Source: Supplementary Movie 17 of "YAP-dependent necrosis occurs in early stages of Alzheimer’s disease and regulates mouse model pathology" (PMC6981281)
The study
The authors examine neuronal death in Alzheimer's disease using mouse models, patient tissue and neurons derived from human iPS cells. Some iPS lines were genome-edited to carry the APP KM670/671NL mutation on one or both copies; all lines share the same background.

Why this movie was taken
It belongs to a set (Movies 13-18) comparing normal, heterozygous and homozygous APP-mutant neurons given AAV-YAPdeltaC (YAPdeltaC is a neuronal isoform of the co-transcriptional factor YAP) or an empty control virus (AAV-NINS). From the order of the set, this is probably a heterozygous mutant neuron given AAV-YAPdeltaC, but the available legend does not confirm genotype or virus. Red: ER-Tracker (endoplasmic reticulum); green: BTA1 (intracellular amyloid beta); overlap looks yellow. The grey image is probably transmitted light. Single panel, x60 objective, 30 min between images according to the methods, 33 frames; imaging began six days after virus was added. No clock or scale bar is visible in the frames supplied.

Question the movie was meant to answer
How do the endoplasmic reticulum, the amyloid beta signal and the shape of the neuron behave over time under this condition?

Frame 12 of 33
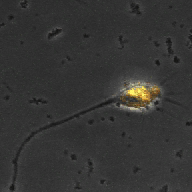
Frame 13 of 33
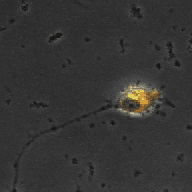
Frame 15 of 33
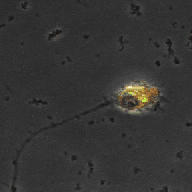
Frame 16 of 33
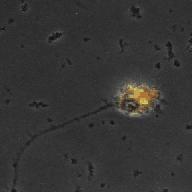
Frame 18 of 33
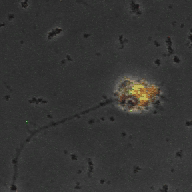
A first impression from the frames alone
The neurite loses about half its contrast in one abrupt step, without retracting, about 3 h before the soma bulges. Seen: the neurite is thick, dark and smooth through frame 11. It fades in frame 12, and by frame 13 it is thin and lumpy and never recovers. Its path, bend and small side spurs stay in place for the next 10 h, and dish specks stay equally sharp, so focus is an unlikely cause. The soma becomes taller and rounder in the same hour. The bulge is seen only from frames 18-19. Known: losing microtubules or actin, energy failure or osmotic stress can thin and bead a neurite. Inference: the process lost thickness, not length, as if cytoplasm drained into the soma or the shaft cytoskeleton collapsed while adhesion points held. If this order is general, process failure could be an early warning of the later swelling rather than its result. The background asks about ER and amyloid and does not predict a neurite-first sequence. One cell cannot show cause.

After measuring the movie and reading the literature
Nerve fibre fades and freezes before cell balloons
In one dying Alzheimer-mutant neuron the long fibre lost half its optical contrast within an hour and then stopped changing, in the same half-hour interval in which the cell body shrank and about two hours before the cell body ballooned; one other mutant cell, of five ballooning cells seen, showed a similar but slower fading and freezing before ballooning.

What could not be tested comes first. No marker of membrane integrity, energy, volume or cytoskeleton exists in these movies, so mechanism and cause are untested, and the order is measured in 2 of 5 ballooning cells.

The fading itself is real. In this movie, which the supplement names as a heterozygous APP-mutant neuron given the empty virus, neurite contrast holds at 19.3 grey levels for eleven frames, falls to 14.8 in frame 12 and 10.1 in frame 13, and never recovers. Dish specks and background do not change. The path stays put, and apparent width is unchanged (2.8 to 2.7 px), so loss of optical density is seen and thinning is not.

Two corrections matter. First, the soma changes in the same frame: the area enclosing the ER stain is 30% below frame 11, and 17% below any earlier frame, while the neurite fades along its whole length together. The soma becomes smaller and rounder, not taller, and enlarges again over the next 2-3 h. Second, the bulge begins at frame 16-17, a lag of about 2-2.5 h.

A further observation: lumps on the neurite shift between frames before the step and sit at the same pixels afterwards. Lower contrast of the lumps before the step explains part, not clearly all, of this.

Movie 9, an untreated homozygous cell, gives a second case. Its lower neurite falls from 22.5 to 9.8 over frames 12-16, more slowly than here, its profile freezes, and a balloon appears at frame 16-17. Its right neurite was already variable before the drop. A third neurite in the same field holds through the event but falls later. In Movie 8 two cells round up or collapse before ballooning by eye, but the one process I measured did not fade. The ballooning cell in Movie 18 could not be scored, and another cell there beads and retracts its neurite without a clear balloon. Movies 14 and 16 show no ballooning and no step by eye.

The best reading is an abrupt failure of the whole cell, with the balloon as a later stage (60%). Neurite-first failure and drainage into the soma are less likely but not excluded.

The paper shows this cell in Fig. 10g, cropped around the soma and jumping from 270 to 540 min, so the event falls in the gap. Neither text nor the figures viewed time the neurites; supplementary figure pages were searched by word, not viewed. The nearest opened paper is the source itself. What is left as new is a dated neurite change before ballooning in two cells.

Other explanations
A. Neurite-first failure that triggers the swelling (first reader): about 15%. For: fading precedes the bulge in 2 of 5 ballooning cells. Against: soma contraction in the same frame in Movie 17; no front along the neurite. A lead shorter than 30 min cannot be excluded.
B. Cytoplasm drains into the soma: about 15%. For: lost contrast, and the soma hull enlarges again in the following 2-3 h. Against: its projected area falls when the neurite fades. Soma thickness, hence volume, is unknown, so this is not excluded.
C. Collapse of microtubules or actin with adhesions holding the remnant: a possible mechanism of the main explanation rather than a separate rival. Lumps and spurs stay in place; no marker tests it.
D. Focus, exposure, drift or display artefact: under 3%. Specks and sharpness are stable. In Movie 9 the upper neurite stayed at 30.6-31.9 over frames 13-18 while two others faded, although it too fell later (16-29 in frames 22-33), so it is a control only for the time of the event.
E. Death caused by repeated imaging: about 7%. Cannot be excluded as the cause of death; it would not alter the order of events.

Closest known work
Nearest that I opened: PMC6981281, the source. Same: same cells, same ballooning, order of amyloid, YAP loss and ballooning. Differs: no neurite timing. Left as new: the dated fading and freezing of neurites 1.5-2.5 h before ballooning in 2 cells.
PMC5341362 (opened, read by keyword): ER-enlargement necrosis in Huntington's disease tissue; neurites appear only in electron micrographs in the passages returned.
PMC6026021 (opened, read by keyword): live imaging of human motor neurons after growth-factor withdrawal. Same: neurite measures change before death. Differs: changes over days, no ballooning.
PMC12502544, PMC3758302, PMC11816953 (abstracts only): dendritic beading, or blebbing, in excitotoxic injury. Same kind of process change; differs in being an induced injury.
PMC11686342 (abstract only): axotomy in iPSC neurons leads to retrograde degeneration and death; there axon injury is the cause.
That processes bead and lose phase contrast in dying neurons is established knowledge, not tested here by a citation. The literature search was short (7 searches).

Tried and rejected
Focus, drift and exposure change: rejected by stable specks and sharpness. Retraction: rejected by overlapping paths. A front along the neurite: not seen at this sampling. True narrowing: not resolved; FWHM 2.8 to 2.7 px in Movie 17 and 3.1 to 3.5 px in Movie 9. Soma 'taller': rejected by height and width.
Results against my reading: in Movie 8 the right process measured 8.3 in frame 13, 5.9 in frame 14, then rose to 14.5 by frame 21 as that cell began to balloon; the cells move and the windows are fixed, so I trust neither direction, but it does not support fading. In Movie 18 a neurite beads and retracts over frames 19-27 without a clear balloon on that cell by then, so neurite failure can take another form. The Movie 9 fixed-window bulge measure was noisy, so its onset is by eye.

